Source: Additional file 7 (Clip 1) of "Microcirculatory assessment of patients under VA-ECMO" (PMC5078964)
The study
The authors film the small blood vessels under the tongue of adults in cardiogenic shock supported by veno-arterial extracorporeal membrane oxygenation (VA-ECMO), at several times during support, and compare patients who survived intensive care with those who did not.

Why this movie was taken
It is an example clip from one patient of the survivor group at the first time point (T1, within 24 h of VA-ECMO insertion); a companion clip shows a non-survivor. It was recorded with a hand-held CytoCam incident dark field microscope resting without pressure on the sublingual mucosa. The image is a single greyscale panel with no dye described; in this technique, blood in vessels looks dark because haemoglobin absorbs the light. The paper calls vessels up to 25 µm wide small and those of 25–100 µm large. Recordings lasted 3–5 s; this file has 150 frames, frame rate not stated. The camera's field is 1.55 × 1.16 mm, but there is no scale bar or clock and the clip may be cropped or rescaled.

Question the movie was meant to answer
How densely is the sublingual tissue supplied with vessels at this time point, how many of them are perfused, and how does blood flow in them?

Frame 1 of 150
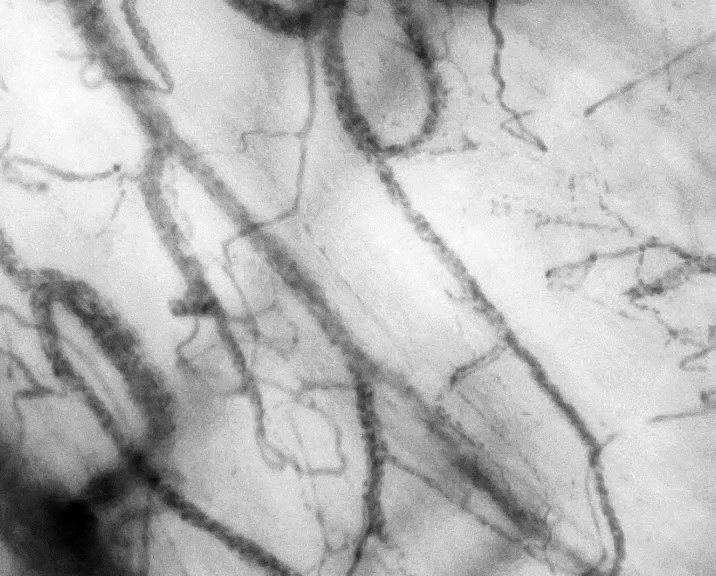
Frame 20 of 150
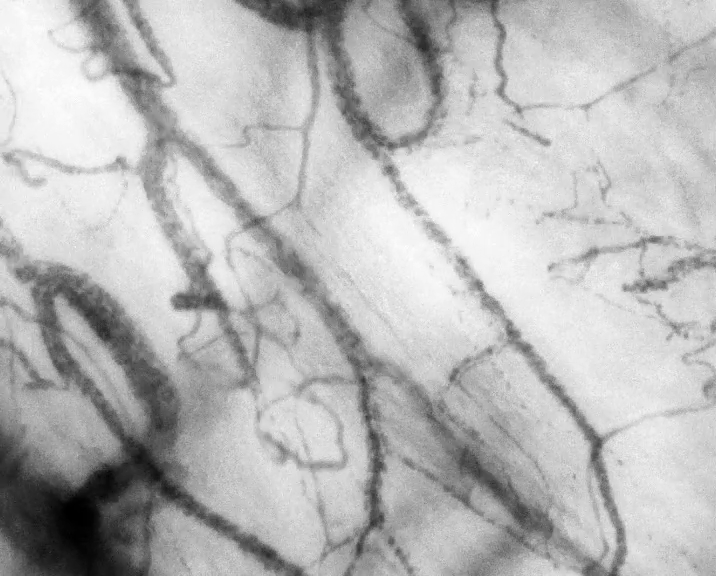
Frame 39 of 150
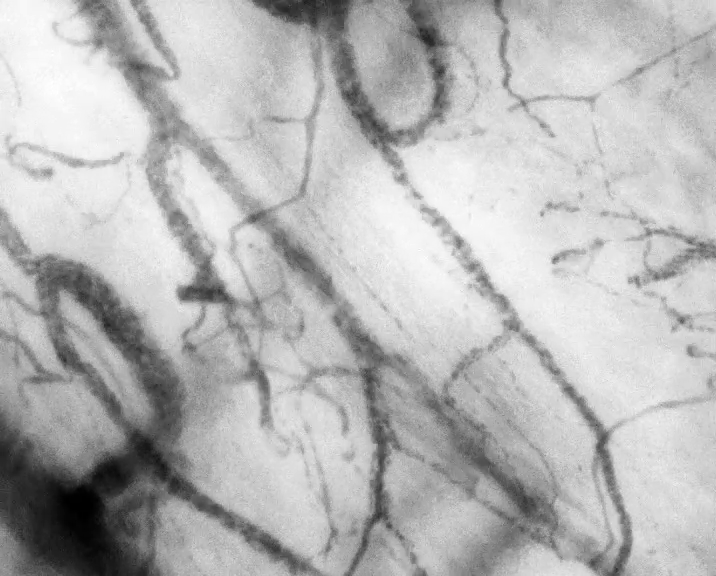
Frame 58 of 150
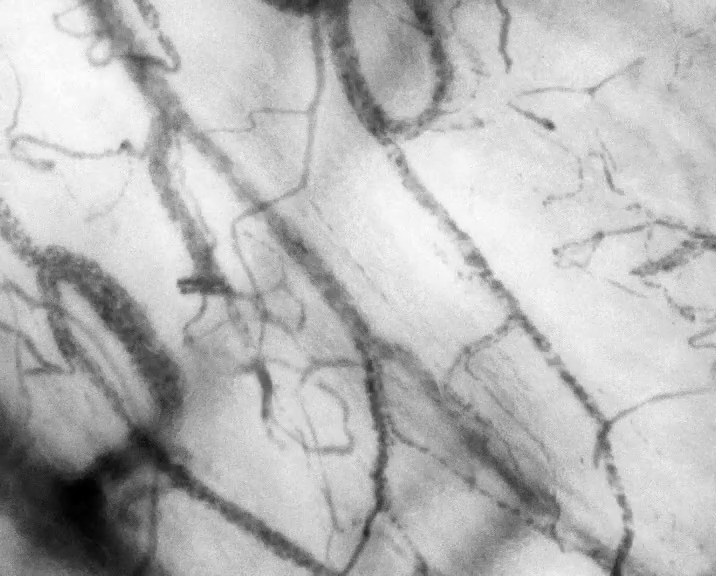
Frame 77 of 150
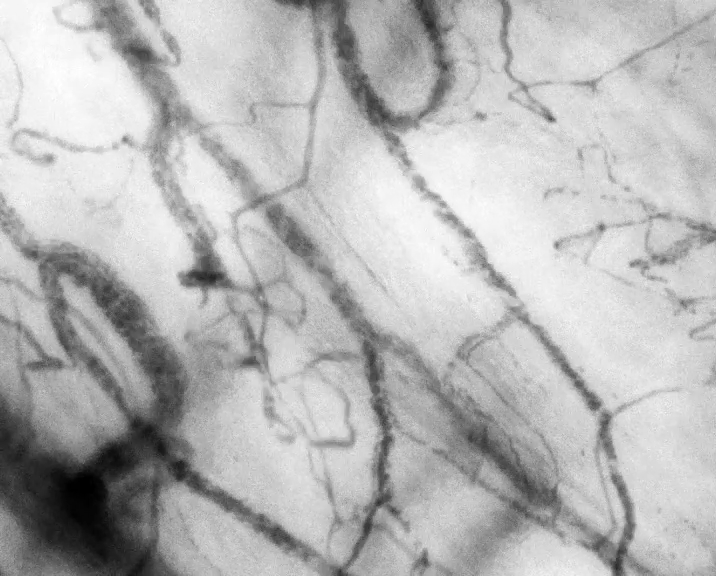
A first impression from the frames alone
The elbow trunk may be a three-way venular junction, not one dilated bend. Seen: a third grainy vessel reaches the apex throughout, with a loosened, streaky column near the junction (for example frames 52, 56, 111). The narrow limb pales or beads repeatedly while the wide limb stays packed. Known: in a single unbranched vessel, gaps entering one limb must leave through the other, although they can disperse as the lumen widens. Inference: the third vessel supplies extra red cells to the wide limb, which would explain both the width step and the lack of matching gaps. This is an alternative to the single tortuous venule proposed in the summary. Flow direction in the third vessel is not established.

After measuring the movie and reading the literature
Two small veins appear to merge at a bend
In one under-the-tongue film from one patient, a widened vessel bend is best read as a place where two small veins meet: a slower side vessel brings blood into the bend and appears to run along the outer edge of the wide vessel, beside a faster stream from the narrow limb.

What is missing comes first. A focus stack would show whether the vessels share a lumen; the file has none. The companion clip could not test repetition. Everything below concerns one bend in one patient.

The first reader proposed that a widened bend is a junction fed by a third vessel, and left that vessel's flow direction open. I read this as the lower-left bend. After drift removal the side vessel reaches the outer side of the apex throughout.

Its flow can be measured. Red-cell texture moves towards the apex at about 29 px per frame, above every mismatched-frame peak, and 2 of 2 patches reappear further along after one frame, though not credibly after two. In the narrow limb, density changes also travel towards the apex (r 0.55 at one frame) and 1 of 2 patches is found nearer the apex. Its texture taken alone does not give a direction, and several windows lean weakly backward. The wide limb carries blood away. Two inflows and one outflow make a venular confluence the best reading.

Across the wide limb, speed rises from about 30 px per frame at the outer edge to 50-63 over the rest in 2 of 3 sections, without a slow band such as a wall between two tubes would give. Following the side vessel's path into the outer edge, 11 of 15 windows keep 29-44 px per frame. A rough flow balance reaches 68-80% with both inflows and about half with the narrow limb alone (inference). That the slow lane is side-vessel blood remains an inference: side-vessel density does not significantly predict the outer lane and does correlate with the early inner lane.

One part of the reader's reasoning fails. Narrow-limb gaps do have a match: its density predicts the inner wide limb two frames later (r 0.39, null maximum 0.23), which fluctuates as strongly. The outer part is steadier. So the junction stands on flow direction, not on missing gaps.

The source paper reports densities and flow scores per patient, and in what I read no junction. Simulations already describe separate velocity peaks where two streams merge (PMC4735796) and skewed flow after mergers (PMC11079571). This is ordinary venular anatomy with known flow physics. What is left is a single human example, and a caution that one centreline speed can overlook a stream about half as fast.

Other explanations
(1) Third vessel runs on as a separate tube overlapping or lying beside the outer edge: about 10%. For: projection image, retained slow speed, summed widths 42 px against 35 px. Against: no stationary or slow band between lanes, though lateral smoothing of 3-4 px could hide a thin wall. Untested for lack of depth.
(2) One unbranched bend with local widening, third vessel crossing: about 5%. For: curved vessels skew flow (stated in PMC11079571); third-vessel density does not significantly predict the outer lane. Against: third-vessel texture enters the apex and the path continues at similar speed; flow balance without it closes only to about half.
(3) Third vessel carrying blood away: about 1%; measured direction is opposite.
(4) Artefact of drift, aliasing or compression: about 1%. Null pairs 12-70 frames apart give smaller peaks and adjoining lanes give different speeds. Common-mode change exists: third and narrow vessels correlate at zero lag (r 0.25-0.27), as do lower narrow limb and outer lane (r 0.27-0.28), so density results are weaker than the patch results. Positive control: the beaded vessel at 47 px/frame, r 0.16, z 9.

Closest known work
PMC4735796 (opened by keyword) is nearest: 2D simulation of red cells through a diverging then converging bifurcation; two streams merge, with two velocity peaks that become one downstream and a cell-poor zone at the confluence tip. Same: distinct speeds persist after merging. Differs: simulated channel, two peaks; here a slow shoulder beside a faster stream.
PMC11079571 (opened by keyword): simulated networks with about 20 mergers, non-parabolic skewed profiles; states that tortuous vessels skew too.
PMC9967909 (opened by keyword): sublingual video, centreline kymographs per vessel; no junction profile in passages shown.
PMC4605724 (opened by keyword): venular network by laser speckle; no confluence-stream passage found.
PMC4065105 (abstract only): red-cell distribution and velocity in a bifurcating microchannel.
Left as new: only a single in vivo human sublingual example. Converging venules are established anatomy.

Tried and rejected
Width-averaged kymographs limited to 35 px lags missed most fast arms, and gave a zero-lag peak in the narrow limb (r 0.09); wider lags with lateral texture resolved more. Two-frame tracking failed in nearly all seeds (7 of 8 step-2 matches at non-adjacent places or below the null; one outer-lane seed worked, r 0.228 against 0.181), so directions rest on one-frame steps and density transport. Square-region density lags (third to outer r 0.35 at 3 frames) weakened when redone along vessel paths with circular-shift nulls (r 0.27, not significant). A weak backward signal (about -59 px/frame, r 0.06-0.07, about 2 null s.d.) lies at and beyond the outer edge. The diagonal vessel below gives -58 at one offset only (r 0.16), so it was not used. Top U loop: one arm resolved. Clip 2: no direction. A pale streak inside the wide limb lies within the fast region, not at the speed step, and was not taken as the stream boundary. A check returned nothing and was rerun as a check.

